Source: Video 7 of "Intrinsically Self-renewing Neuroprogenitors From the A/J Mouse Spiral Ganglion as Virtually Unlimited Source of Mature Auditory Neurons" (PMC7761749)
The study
The authors culture progenitor cells from the spiral ganglion of A/J mouse pups ("phoenix" cells), differentiate them, and compare their markers and calcium responses with those of human fetal sphere-derived cells and mouse spiral ganglion explants.

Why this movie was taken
It is one of the explant recordings in the comparison. A spiral ganglion explant from a C57Bl6/J pup (postnatal day 5) was loaded with the calcium dye FLUO-8 (brighter when calcium rises) and exposed to 100 µM glutamate; companion movies use ATP or kainate. Single panel: grey transmitted-light image with a cyan overlay, presumably FLUO-8 (the colour key is not stated). The methods give one picture per second for 3 min, but the file has about 304 distinct images, so timing is uncertain. The moment of glutamate addition is not marked. No scale bar or clock is visible. The straight dark lines are not explained. The movie was identified by file number.

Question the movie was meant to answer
Does the calcium signal in the explant culture change when glutamate is applied, and if so, when and in which cells?

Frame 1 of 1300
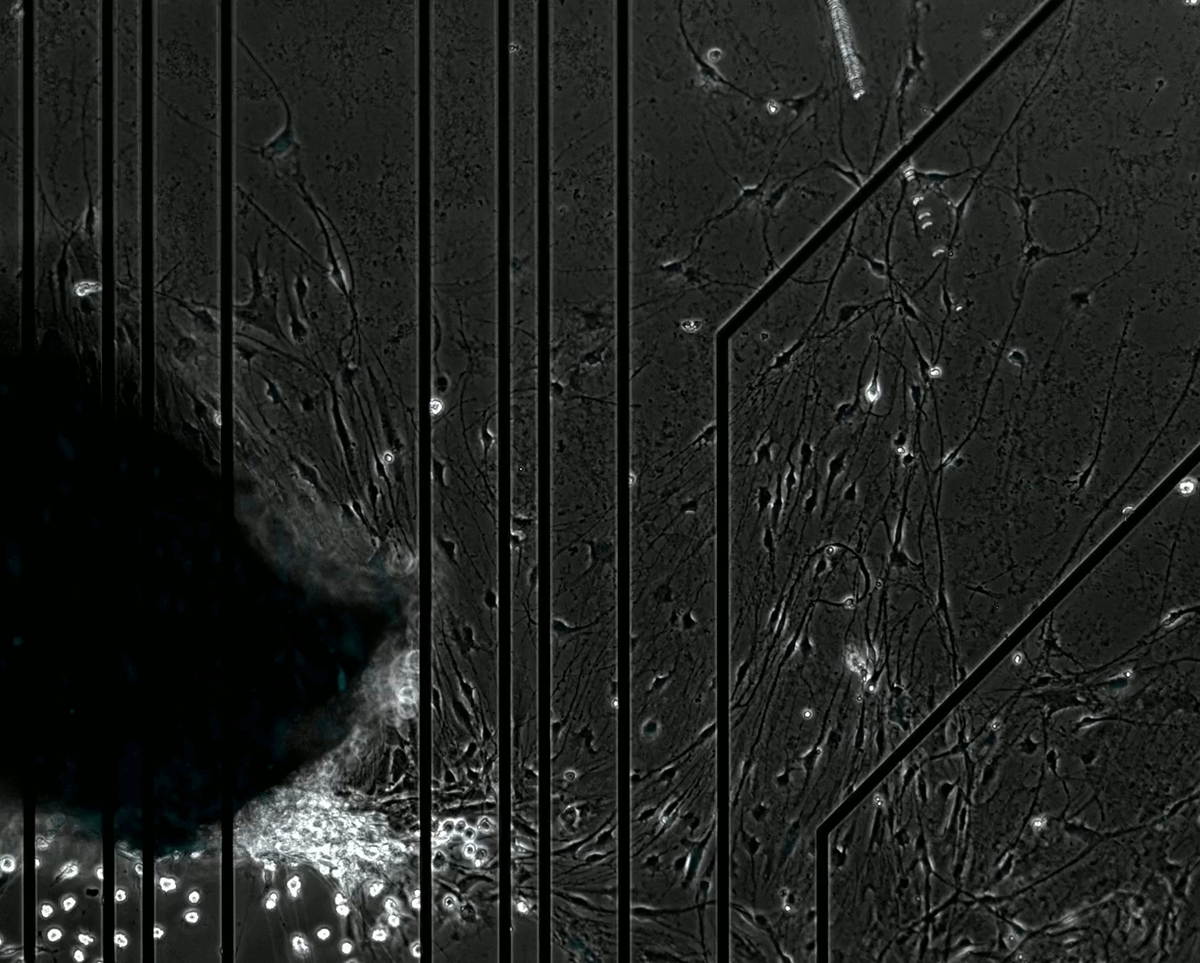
The culture is a piece of spiral ganglion, the cluster of auditory neurons linking cochlear hair cells to the brainstem, which has sent cells and processes out over the dish. The explant core is thick enough to block the transmitted light. From its edge, spindle-shaped cells stream outward alongside long thin processes. By shape, many are probably Schwann-like glia or fibroblasts, and a few compact cell bodies with slender processes could be neurons, but no marker confirms this. Phase-bright round cells below the core are loosely attached or possibly dying. The straight dark lines may be electrode-array tracks.

In the cochlea, hair cells release glutamate onto AMPA-type receptors on these neurons. The resulting depolarisation opens voltage-gated calcium channels, and some glutamate receptors also pass calcium. Glia can respond too, often through metabotropic receptors that release stored calcium, which tends to be slower. Bath glutamate therefore tests which cells carry working receptors.

For now, calcium appears low: the presumed FLUO-8 signal is faint, confined to scattered outgrowth cells, including one process-bearing cell above the core, and a few small spots within the explant. Uneven dye loading could also explain these differences. This looks like a resting baseline, though the frame alone cannot show whether glutamate has arrived.

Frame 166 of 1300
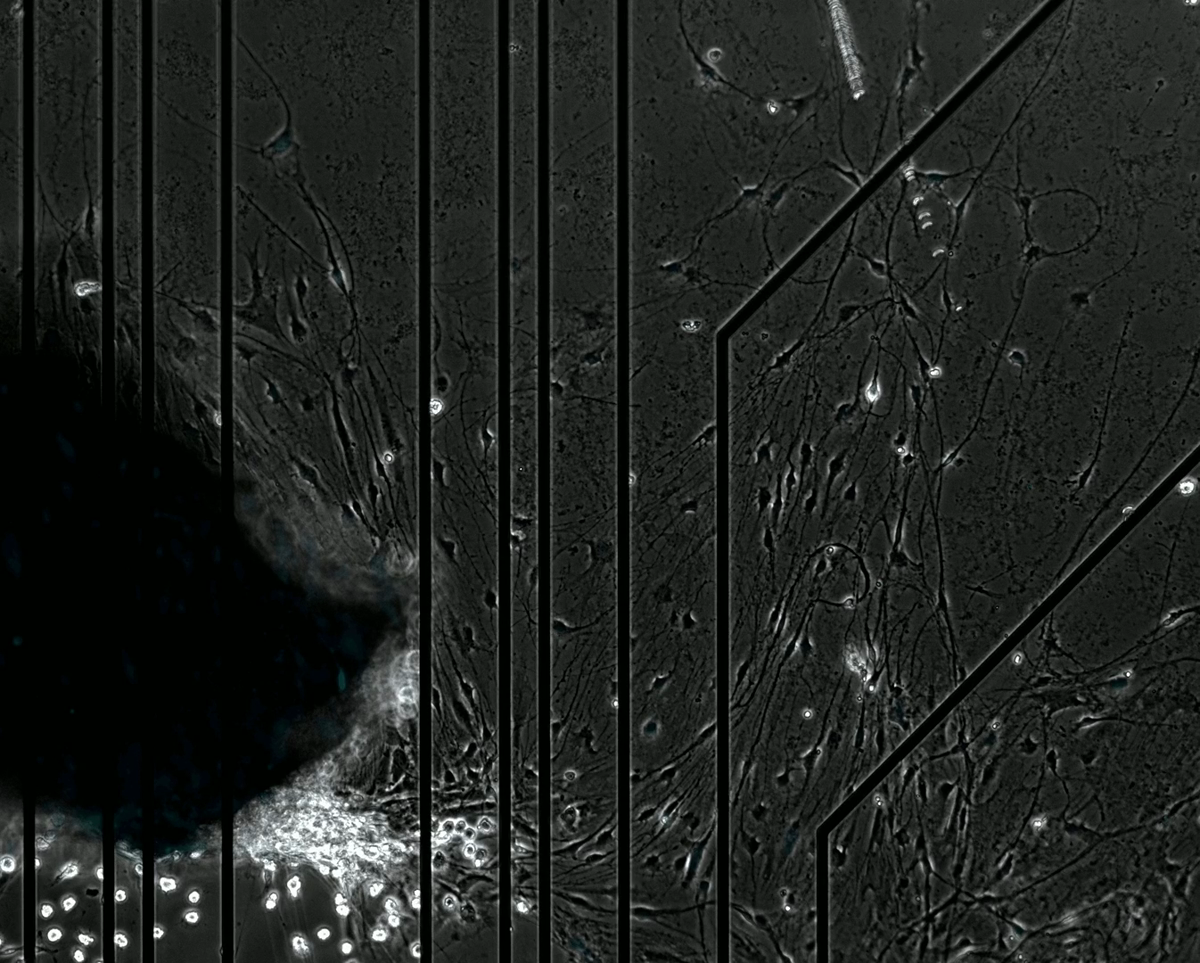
Most of the culture still holds calcium near rest, with no sign of a shared response to glutamate. The spots in the explant core and the process-bearing cell above it keep nearly the same presumed FLUO-8 signal, so their calcium is steady at this sensitivity.

One elongated cell in the crowded lower outgrowth looks slightly more active than at the start, and a branched cell farther out is fainter still in its gain; other cells vary no more than repeated baseline images do. Glutamate reaching the bath would be expected to recruit receptor-bearing cells more broadly, so an isolated rise like this is probably spontaneous, perhaps store release in a glial or fibroblast-like cell. Cell identity remains unproven. The interval therefore still fits a baseline, though an early or weak response cannot be excluded.

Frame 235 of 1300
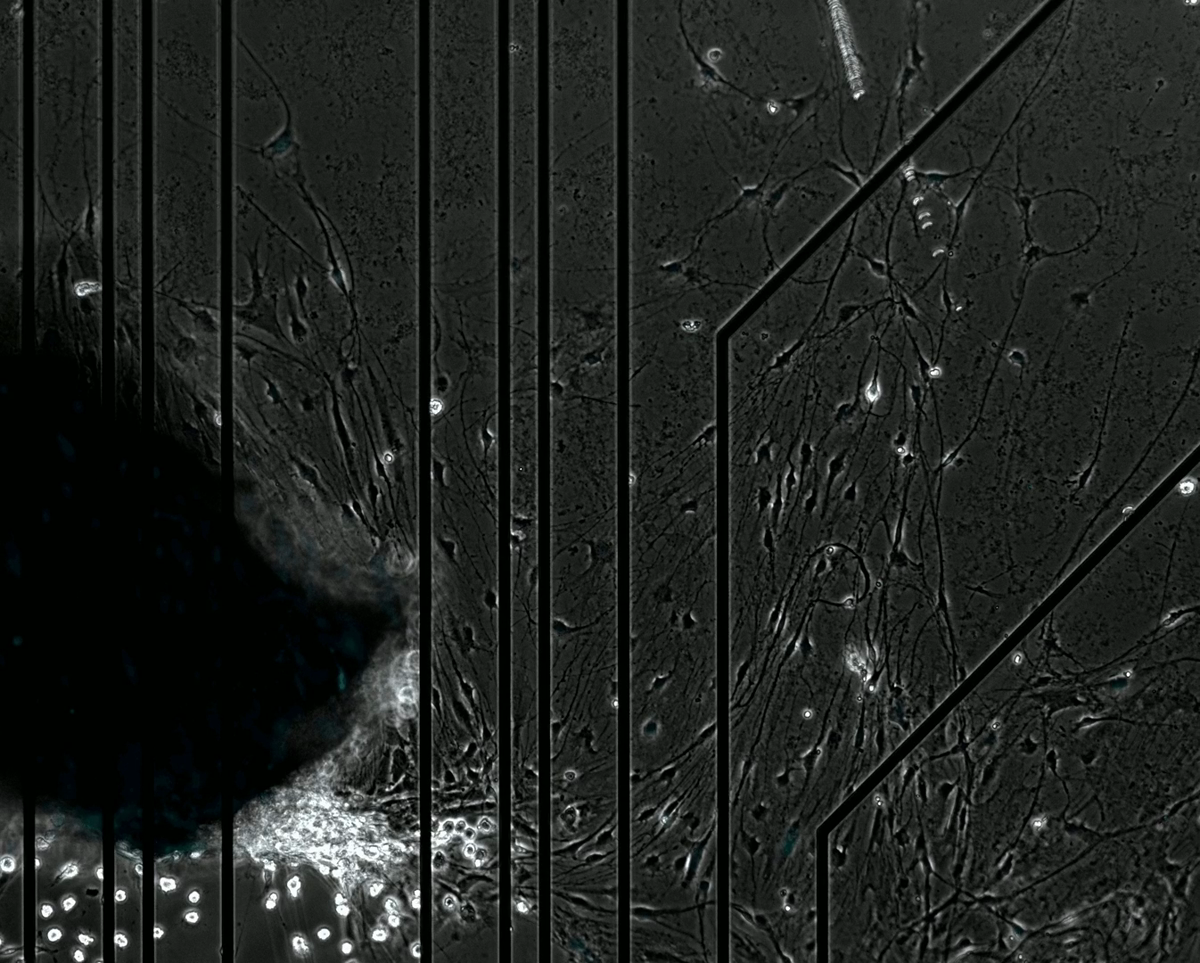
The culture as a whole is still at rest: calcium has not risen together across the neurons and glia, so no shared glutamate response has begun. The process-bearing cell above the core keeps its steady presumed FLUO-8 signal, as do the small spots inside the explant, and most outgrowth cells stay dim.

The exception is the elongated cell in the lower outgrowth suspected earlier. Its signal is now roughly double that at 166 and well above the variation in other cells, so this rise is probably real. Because its neighbours do not join, it looks like spontaneous store release or the first failure of calcium control in one already stressed cell rather than a response to a shared stimulus.

The stability elsewhere also argues against general calcium overload or progressive dye loss over this interval. It gives a usable baseline, although glutamate that has arrived without driving a detectable response would look the same.

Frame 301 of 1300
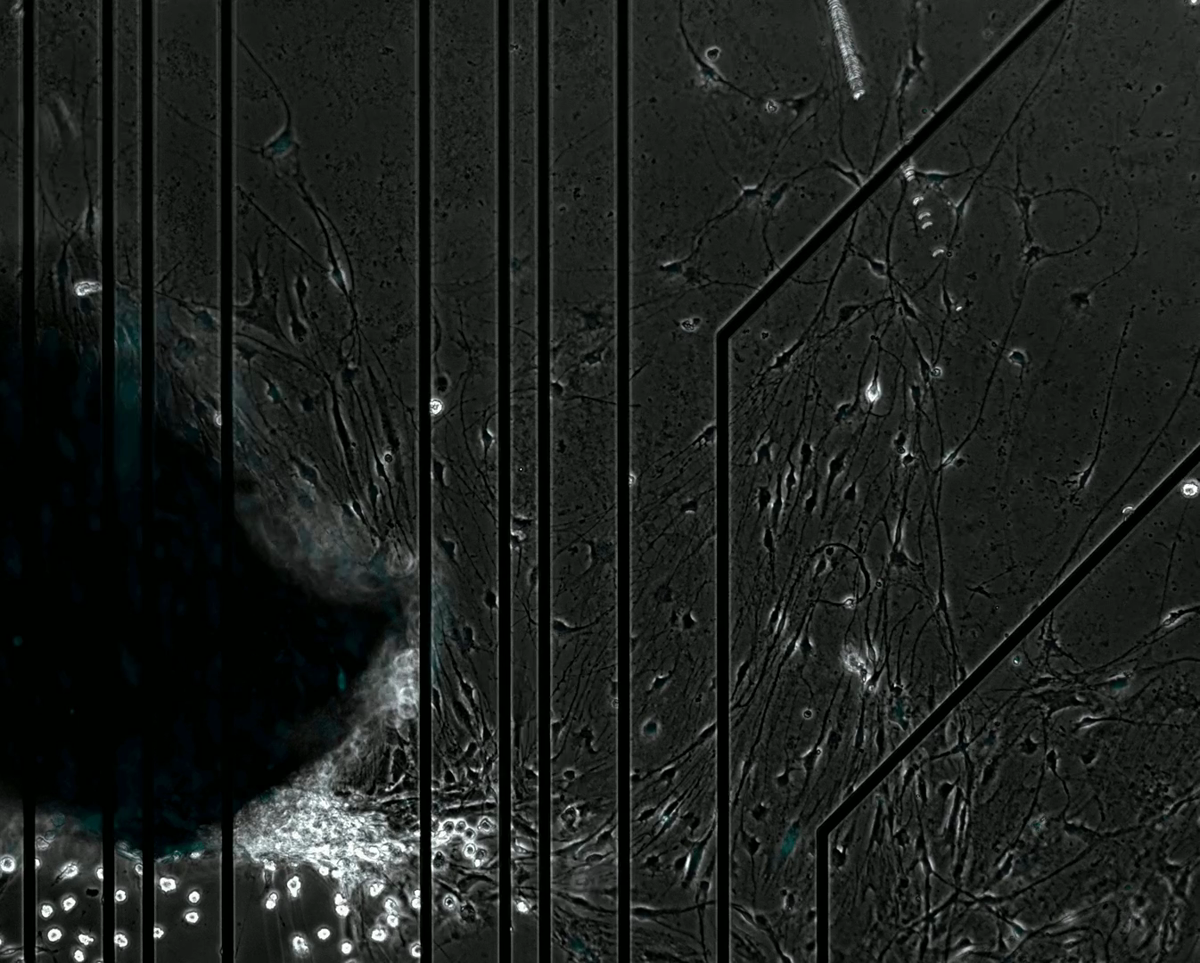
Calcium is now rising in many cells at once, the first shared response in this culture. The strongest change is along the explant's upper rim, where a patch and streaks of elongated cells or bundled processes gain presumed FLUO-8 signal, and beside the explant's tip, where another fibrous band lights up. The process-bearing cell above the core gains about half of its earlier signal again, and several scattered outgrowth cells brighten modestly, while most spindle-shaped cells stay dim.

The bath seems to have been disturbed just before calcium moved. From about frame 251 the transmitted image changes, with haze beside the explant's tip, yet calcium stays almost flat until 301, when some loose round cells also shift or fade and a blurred object appears above the explant. That order fits fluid being added, probably with the glutamate. Receptor-driven calcium entry in neurites is plausible, as is store release in the glia that ensheathe them; at the thick rim the two cannot be separated. Flow itself can raise calcium mechanically, so glutamate is the likely but unproven trigger.

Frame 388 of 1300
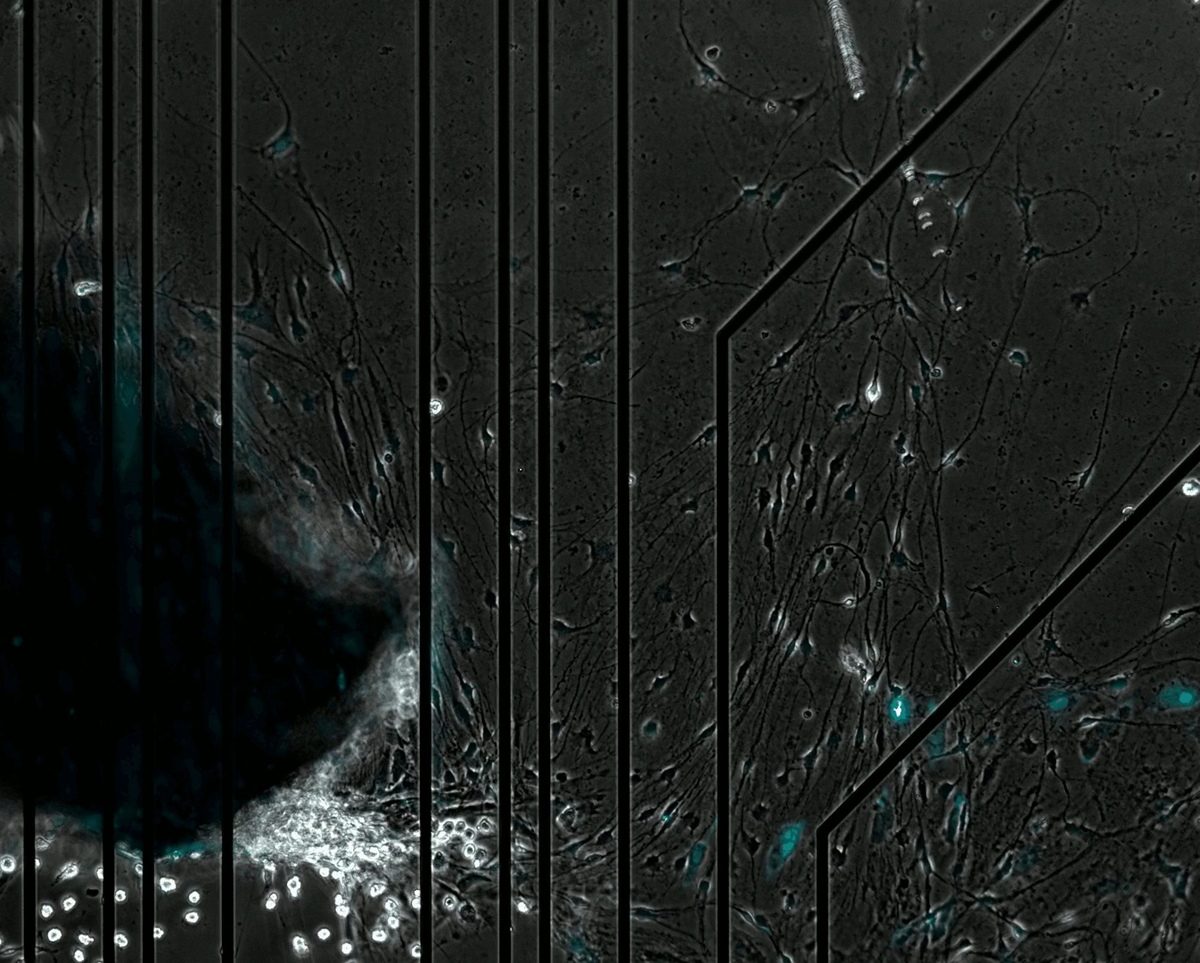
Calcium is climbing across the outgrowth, and a few cells in the distant outgrowth have surged far beyond the rest. By frame 351 an angular, dimly loaded cell has rounded up, turned phase-bright and gained about four times its earlier presumed FLUO-8 signal. The elongated cell that was already rising before the shared response more than doubles again, and several broad, flat cells brighten with it. All were in place beforehand and their surroundings do not move, so neither arrival of loose cells nor a focus shift explains the gain.

Behind these surges a weaker rise is spreading. About four in ten outgrowth cells are now clearly above baseline, against one in ten at 301, and the explant rim keeps its higher signal. The process-bearing cell above the core adds little in this step.

Two processes may therefore overlap. The shallow, shared rise could be a response to glutamate in neurons and glia. The rounding cell looks more like calcium overload, in which the cell skeleton and adhesions give way. The flat shapes suggest glia or fibroblast-like cells, though no marker shows this.

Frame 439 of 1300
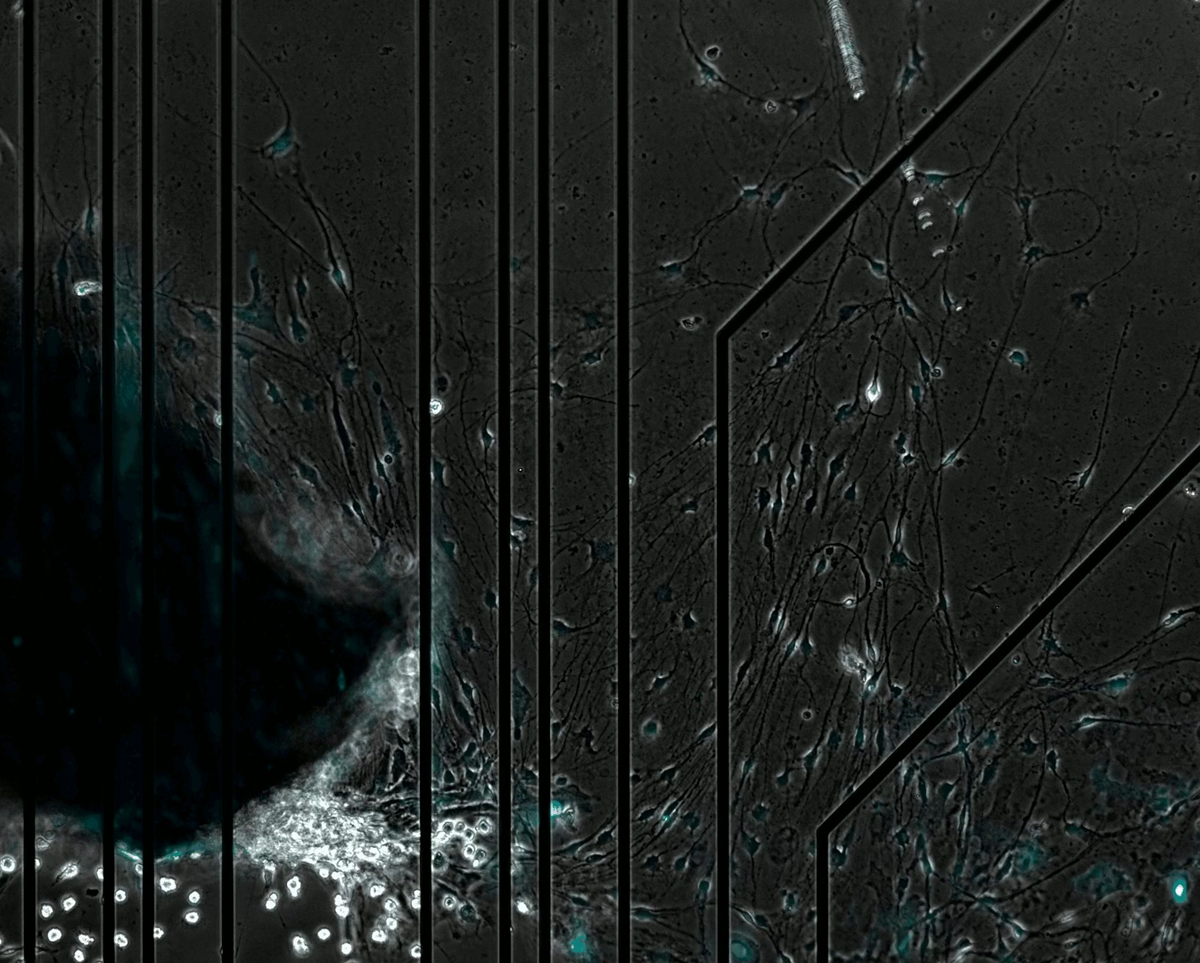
The strongly lit distant cells have lost their dye where they stood, which fits membrane rupture after calcium overload. Between frames 397 and 405 the compact cell's presumed FLUO-8 signal falls to about a tenth and its phase-bright body disappears; the elongated cell leaves a dark round remnant and a flat one an empty ring. Pumping calcium out would have dimmed these cells without destroying their outlines, although detachment remains possible where no remnant is seen. Farther out, an angular cell already present at 388 rounds up and surges about fivefold, repeating the step the compact cell took before it. Several flat cells now show hazy, patchy signal.

The shared, shallower rise continues meanwhile. Roughly three quarters of the intact outgrowth cells are above baseline, including elongated cells above the explant and along its tip, and the process-bearing cell above the core now holds about twice its starting signal. A slow receptor-driven rise in neurons and glia is possible, but so is a general loss of calcium control, of which the bursting cells would be the extreme.

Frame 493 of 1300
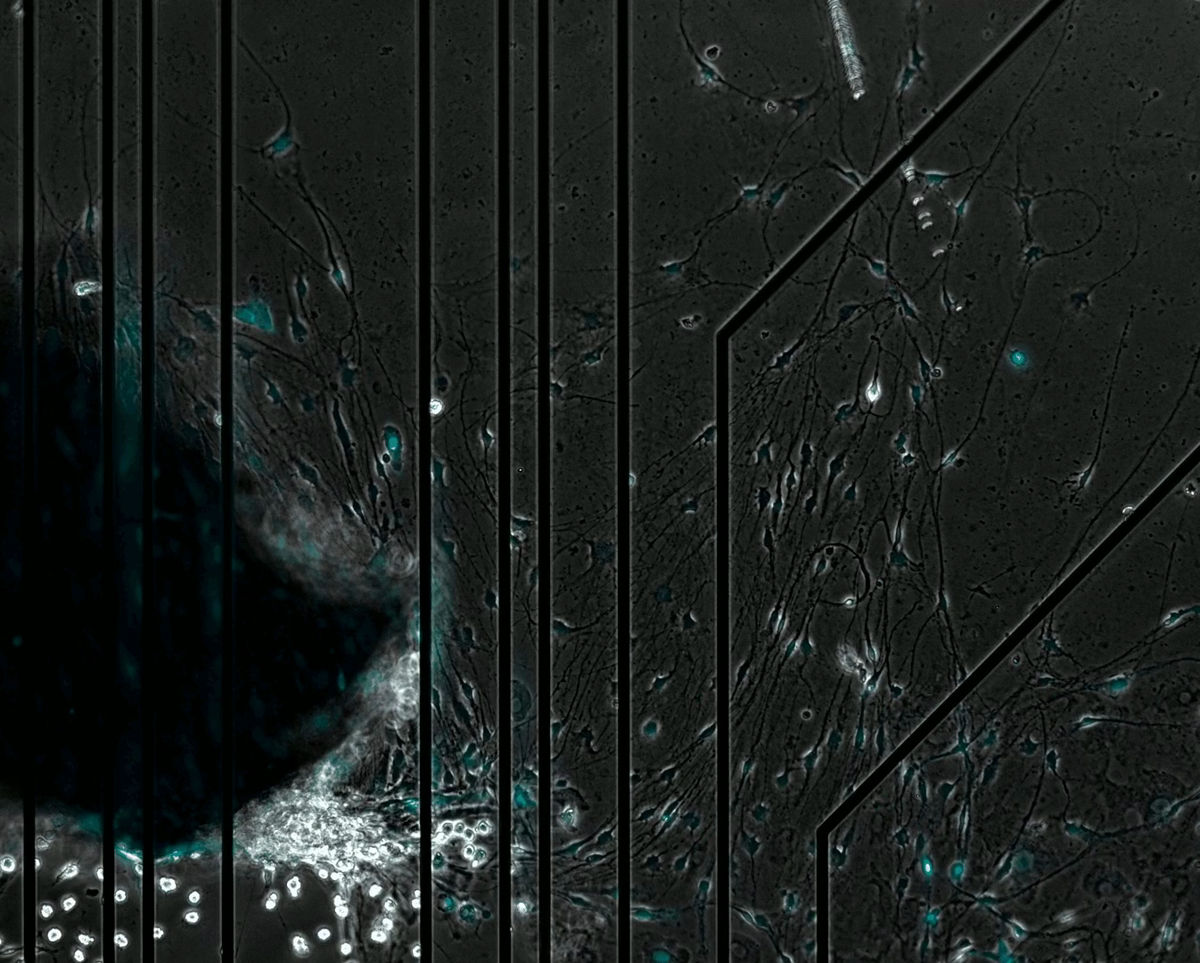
A new set of cells surges with calcium and the previous one is lost, again in cells that were already there. The bright compact cell in the far outgrowth loses its dye completely by frame 457. In the same step three bodies in the distant branched network, an angular branched cell above the core, an elongated cell near the explant's tip and an isolated round cell in the upper outgrowth brighten about three- to sixfold. All can be found dimly loaded in the same places at 439. The cell above the core has drawn in its branches and become polygonal, and the one near the tip has become oval, so strong calcium entry comes with rounding.

The shared rise underneath keeps growing: most intact outgrowth cells are now above baseline, and the process-bearing cell above the core gains about a quarter.

The scatter of the surging cells argues against a wave passed from neighbour to neighbour. Each cell seems to lose calcium control at its own moment, through sustained glutamate-driven entry or a more general injury; nothing here distinguishes them.

